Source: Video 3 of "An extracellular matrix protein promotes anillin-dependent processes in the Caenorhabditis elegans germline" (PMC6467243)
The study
The authors work in the germline of living, anaesthetised young adult C. elegans hermaphrodites. They test whether the extracellular matrix protein HIM-4 (hemicentin) has any influence on the cytoskeletal scaffold protein anillin (ANI-1), using RNAi, mutants, live imaging and photobleaching.

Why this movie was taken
It is the photobleaching (FRAP) recording of GFP::ANI-1 without him-4 RNAi, the control for a matching him-4(RNAi) movie. GFP is knocked in at the endogenous ani-1 gene, so brightness reports the amount of ANI-1. The text places these experiments on the rachis membrane in the mitotic zone of the gonad. A region is bleached with a pulsed laser on a spinning disk confocal, in a single plane. The two panels appear to be the same view: left, GFP bright on black; right, inverted grayscale. The printed clock runs from 0 to 306 s, about 3 s per frame (the methods state 20 s intervals). The bleached area is not marked, and there is no scale bar.

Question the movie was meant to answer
After a region is bleached, does GFP::ANI-1 signal return there, and if so how much and how fast?

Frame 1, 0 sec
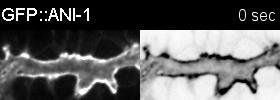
The tube running through this view is the rachis, the shared cytoplasmic core of the syncytial germline. Germ cells surround it, and in this tissue each normally opens into it through a stable actomyosin-rimmed opening, a relative of a cytokinetic ring that never closes. Anillin is known to link actin, myosin, septins, RhoA and membrane lipids, so ANI-1 probably helps hold this contractile lining together.

GFP::ANI-1 is concentrated on the rachis membrane, which forms a nearly continuous bright lining. The germ cell interiors are dark and their lateral partitions only faint, so ANI-1 is strongly polarised to the rachis side. The lining is uneven: smooth arcs bow around some germ cells, while beaded accumulations and bright corners lie where neighbouring cells meet, probably where opening rims or membrane folds are cut edge-on. The intermediate signal inside the core could be a soluble ANI-1 pool, or membrane above and below the focal plane.

Bleaching will destroy GFP locally without removing the protein, so returning signal would require unbleached ANI-1 to arrive by exchange with cytoplasm or movement along the cortex. No clear bleached gap stands out yet, so this looks like the pre-bleach state, with the lining intact.

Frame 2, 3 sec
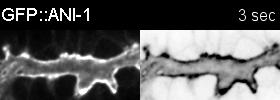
The rachis lining holds steady over these 3 seconds: ANI-1 keeps the same smooth arcs around germ cells, and the same beads and bright corners stay in place without visibly moving, merging or fading. Stable position does not mean the molecules are static, because ANI-1 could be binding and leaving the cortex in balance without altering this pattern; only bleaching can separate the two. What the stillness does show is that the lining is not being visibly pulled or remodelled on this timescale, so a later local loss of GFP would be easy to tell from tissue movement.

The faint mottling of ANI-1 signal inside the core shifts slightly, which could be protein moving in the shared cytoplasm but is no larger than expected from imaging noise. No stretch of lining has lost its GFP, so this still looks like the pre-bleach state.

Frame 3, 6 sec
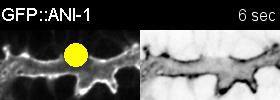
The laser has now bleached GFP::ANI-1 along one stretch of the rachis lining. The beaded, ANI-1-rich segment between two smooth arcs has gone dark, and the disc drawn on one panel marks the spot; the unobscured panel shows the gap itself. ANI-1 protein is presumably still there but no longer fluorescent.

The membrane does not appear to have been cut. The arcs on either side keep their curvature, their ends do not spring apart, and the opposite lining keeps its shape, whereas severing this lining elsewhere made it recoil at about 1.1 µm per second (PMC6224597). A dip of roughly 8% in unbleached lining is shared across the field, so it is probably an exposure effect rather than loss of ANI-1.

The core still has signal up to the gap, but directly beneath it that signal has fallen by about a third, well beyond the shared dip. Soluble ANI-1 may have partly mixed in from the neighbouring core, or the core and membrane above and below the focal plane may have been only partly bleached. The lining itself has not refilled, so cortical ANI-1 is probably bound and exchanges more slowly. This is the starting point for measuring recovery.

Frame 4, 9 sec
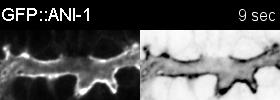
Bleached ANI-1 is barely being replaced on the rachis lining yet. With the marker disc gone, the gap is open in both views, and its floor is darker than the core beside it. The arcs on either side still end abruptly and the gap has kept its width, so ANI-1 has not visibly spread along the cortex from the edges, as fast lateral diffusion would make it do. The core still stops at a clear boundary against the dark germ cells across the gap, so the membrane is probably intact, and the cut ends again show no recoil.

The dim zone in the core beneath the gap also remains, at about two-thirds of its level before the bleach. A freely soluble protein would be expected to even out within seconds, so part of this signal may be slow-moving ANI-1, membrane above and below the focal plane that was bleached too, or glow from the bright lining that has now been lost. Three seconds is too short to call the lining pool immobile.

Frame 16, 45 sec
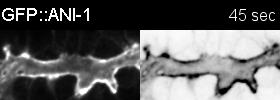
Unbleached ANI-1 is returning to the bleached rachis lining, slowly but steadily. By about 15 to 21 seconds a faint edge forms along the gap, and by 45 seconds it is a thin, patchy line, slightly brighter than the core over most of its length but still well under half as bright as the arcs on either side. Close to a fifth of the signal lost from this stretch is back.

Signal extends inward from the arc ends, which now taper instead of stopping abruptly, but the middle of the gap has gained almost as much as the parts near the ends. Spread along the cortex would favour the ends, while binding from the core would fill the whole stretch, so both may contribute; the patches could also mark sites where ANI-1 binds best.

The dim core beneath has not refilled. A freely mixing soluble pool should have evened out by now, so the lost signal there was probably not freely mobile: perhaps bound ANI-1 above and below the plane, or glow from the bright lining.

The returning line follows the old boundary between core and germ cells, and the neighbouring arcs have not moved, which supports an intact membrane. Most of the lining's ANI-1 therefore appears to be held for longer than half a minute, probably by the actomyosin cortex.

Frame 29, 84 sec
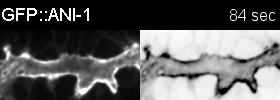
ANI-1 keeps accumulating on the bleached rachis lining, gradually and without a sudden phase. The patchy line of 45 seconds is now continuous across the gap, linking the two arcs, although it is still clearly weaker than they are. About 30% of the lost signal is back roughly 80 seconds after the bleach, so recovery is real but well short of complete.

The lining fills in place: the small scallops and beads seen earlier stay where they were and strengthen together, with no bright front sweeping inward from the arc ends. This shifts the balance toward ANI-1 binding from the core along the whole stretch, probably at sites already set by the underlying actomyosin cortex or by membrane folds. Some spread along the cortex near the ends remains possible.

The scallops and neighbouring arcs hold their shape, so ANI-1 is probably being exchanged on an intact scaffold rather than the lining being rebuilt. The core beneath is still dim and has not refilled at all while the lining has gained, so its missing signal does not behave like a soluble pool waiting to mix in.

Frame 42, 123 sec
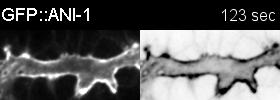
ANI-1 is still returning to the bleached rachis lining at a slower but substantial pace. These 39 seconds bring the stretch from about 30% to nearly 40% of its lost signal, roughly two-thirds of the gain made in the preceding 39 seconds. The line becomes stronger and more even, with its small beads and scallops more distinct in the same places, yet it stays weaker than the arcs on either side.

A steadily slowing rise is what exchange toward equilibrium would produce, and it does not by itself require two ANI-1 populations. A fraction held much longer, perhaps by actomyosin or septins, could still emerge as incomplete recovery, but there is no plateau yet.

The arcs do not visibly dim next to the gap, which gives no sign that they are the main donors, although a small loss would be hard to see. The rachis keeps its shape, so exchange continues without visible remodelling.

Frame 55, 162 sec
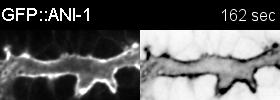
ANI-1 continues to return to the bleached lining without levelling off. Over these 39 seconds the stretch climbs from nearly 40% to about 45% of its lost signal, a steady gain many times larger than the flicker between frames, though slower than before. The same small scallops darken together along a continuous line, so incoming ANI-1 is still occupying sites already there. It is replacing protein that takes minutes, rather than seconds, to leave the cortex.

The arcs and the bright corners between germ cells keep their positions, so this slow exchange takes place on a lining that is not visibly contracting or being rebuilt. Unbleached lining elsewhere hardly fades, so loss from repeated imaging is not masking much of the rise.

At one end of the rachis, far from the bleach, one small ring-like ANI-1 structure becomes less distinct, which could be local membrane movement or a slight focus change. At the opposite end, a bright ANI-1 spot is slowly strengthening, for which the same explanations apply.

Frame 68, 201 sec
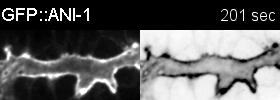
ANI-1 is still being replaced on the bleached lining. The scallops strengthen again in these 39 seconds, and the stretch now holds about half of the signal it lost, a little over three minutes after the bleach. The rate is well below that of the first 80 seconds but has declined smoothly, as slow exchange with an unbleached pool would predict. Any fraction that never exchanges cannot be sized until the rise stops.

The same scallops have persisted as fixed landmarks since the signal returned. Incoming ANI-1 has probably been occupying sites on a stable scaffold or folded membrane, rather than building new structures. The recovered stretch is approaching the brightness of the thin, smooth arc on one side but remains much weaker than the ANI-1-rich arc on the other.

At the far end of the rachis, the small ring-like structure is somewhat clearer again. Its earlier blurring was therefore reversible, more likely a slight focus shift or membrane movement than loss of ANI-1.

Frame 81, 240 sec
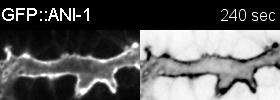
ANI-1 on the bleached lining makes a further, smaller gain over these 39 seconds, bringing the stretch to a little over half of its lost signal. The rise is too gradual to follow from one frame to the next but clearly exceeds flicker across the interval. Exchange is therefore still under way nearly four minutes after the bleach, and each step is smaller, as expected when labelled and bleached molecules approach balance.

The unbleached lining is not uniform over this interval: the thinner arc beside the gap loses a few percent, while the ANI-1-rich arc on the other side and the opposite lining hold steady. That local loss could be ANI-1 leaving this arc, but a slight tilt in focus is equally likely, since the bright spot at the opposite end of the rachis strengthens meanwhile. General fading from imaging would dim all of them.

The arcs, corners and spur-like recesses between germ cells keep their shape, so ANI-1 is turning over on a rachis lining that is not visibly contracting or remodelling.

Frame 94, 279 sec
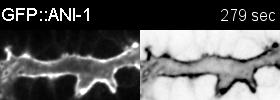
ANI-1 still creeps back onto the bleached lining. More than four and a half minutes after the bleach, the stretch is a continuous scalloped line that has regained a little under 60% of its displayed loss, with a gain over these 39 seconds similar to that of the last interval. The exchange that began in the first seconds is still running at low speed, so the missing part includes ANI-1 that leaves the cortex over many minutes, perhaps held through actomyosin, septins or membrane lipids, and possibly some that hardly exchanges.

The stretch is now about as bright as the thin arc on one side, but remains well below the ANI-1-rich arc on the other and its own beaded state before the bleach. The lining's normal ANI-1 content varies from site to site, so recovery has to be judged against the same stretch. Its beads were close to the brightness ceiling of the recording, which means the true recovered fraction could be lower.

The ANI-1-rich arc keeps its dense patch in the same place, with no visible dimming or drift toward the bleached stretch. Lateral flow of cortex is therefore not feeding recovery noticeably, although molecules exchanging in place would leave this pattern unchanged.

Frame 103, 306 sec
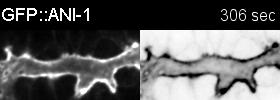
The bleached lining changes very little over these last 27 seconds: ANI-1 keeps the same scalloped, continuous line, and any gain is close to the flicker between frames. The rise may be reaching its plateau only now, but this interval is too short to tell.

The movie's answer is therefore that ANI-1 does return to the rachis lining, to roughly 55 to 60% of its displayed loss in five minutes. Half of that gain came within about 75 seconds of the bleach and the rest over the following minutes, with no early plateau. This fits slow exchange, probably with binding along the whole stretch, and a remainder that stays bound for many minutes. In the early meiotic rachis, myosin NMY-2 is about 53% mobile with a half-time near 104 seconds, while ANI-2 is only about 29% mobile (PMC6224597), so ANI-1 in this one recording looks closer to the myosin. Such turnover would suit a scaffold that keeps germ cell openings stable while its parts are renewed.

Laser damage to some binding sites is an alternative that would also cap recovery without deforming the membrane. Whether HIM-4 affects this exchange cannot be judged here; it needs measured curves from this control and the him-4(RNAi) movie.

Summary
The rachis is the shared cytoplasmic core of the germline, and germ cells open into it. Anillin (ANI-1) concentrates on the rachis lining, where it probably helps the actomyosin cortex hold those openings stable. The lining is intact at 0–3 s. By 6 s the laser has bleached one beaded stretch, and the cut ends show no recoil at 6–9 s, so the membrane was probably not severed. ANI-1 begins returning by about 15–21 s, forms a patchy line by 45 s and a continuous one by 84 s, then keeps gaining at a smoothly falling rate until about 279 s, with little change in the last 27 s. The line strengthens in place, with no bright front moving in from the ends. This suggests ANI-1 binding along the whole stretch, although some spread along the cortex cannot be excluded. The rachis keeps its overall shape, so ANI-1 exchanges on a lining that is not visibly remodelled. Part of it probably stays bound for many minutes.

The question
GFP::ANI-1 does return, but only partly within five minutes. The stretch regains about 18% of its lost signal by 45 s, 30% by 84 s, 39% by 123 s, 50% by 201 s and roughly 55–60% by 306 s. Half of that gain comes within about 75 s of the bleach. Unbleached lining changes little overall, so imaging fade hardly affects these values, but the beads were near saturation beforehand, so the true fraction could be lower.

The movie answers clearly that signal returns, and approximately how much and how fast. It does not fix the final level, because the rise has barely stopped. Very slow exchange, a limited unbleached pool or laser-damaged binding sites could explain the incomplete recovery. In the same paper's ANI-2 recording the bleached signal regains less than a tenth, so spontaneous return of GFP fluorescence is an unlikely explanation. One control recording cannot show whether HIM-4 matters; in the single him-4(RNAi) recording ANI-1 returns at least as fast, but that rachis also changes shape.

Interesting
1. The thick ANI-1 beads of 0 s do not regain their strength by 306 s; a thinner contour with scallops in similar places returns, about as bright as one neighbouring arc and weaker than the other. Beads may hold the slowest-exchanging ANI-1. The difference is visible, but the explanation is uncertain, since beads could be membrane folds. Bleaching beads and smooth arcs separately, with a membrane marker, would test this.

2. The core just beneath the gap drops by about a third at the bleach and does not recover in five minutes, while the lining does. Freely soluble ANI-1 should have refilled it. The lost signal may have been bound ANI-1 above and below the plane or glow from the lining, though recovering lining did not bring it back. My confidence is low. Bleaching the core alone, with free GFP as a comparison and z-stacks, would separate these.

3. Away from the bleach, a bright spot at one end of the rachis grows rounder, larger and about a quarter brighter between 0 and 306 s, and the lining leading to it strengthens. Near the other end, a dense patch and the arc beside the gap lose about 6–7%, mostly after 200 s. ANI-1 may redistribute locally, but a slow tilt in focus is equally plausible. Unbleached z-stacks would decide.

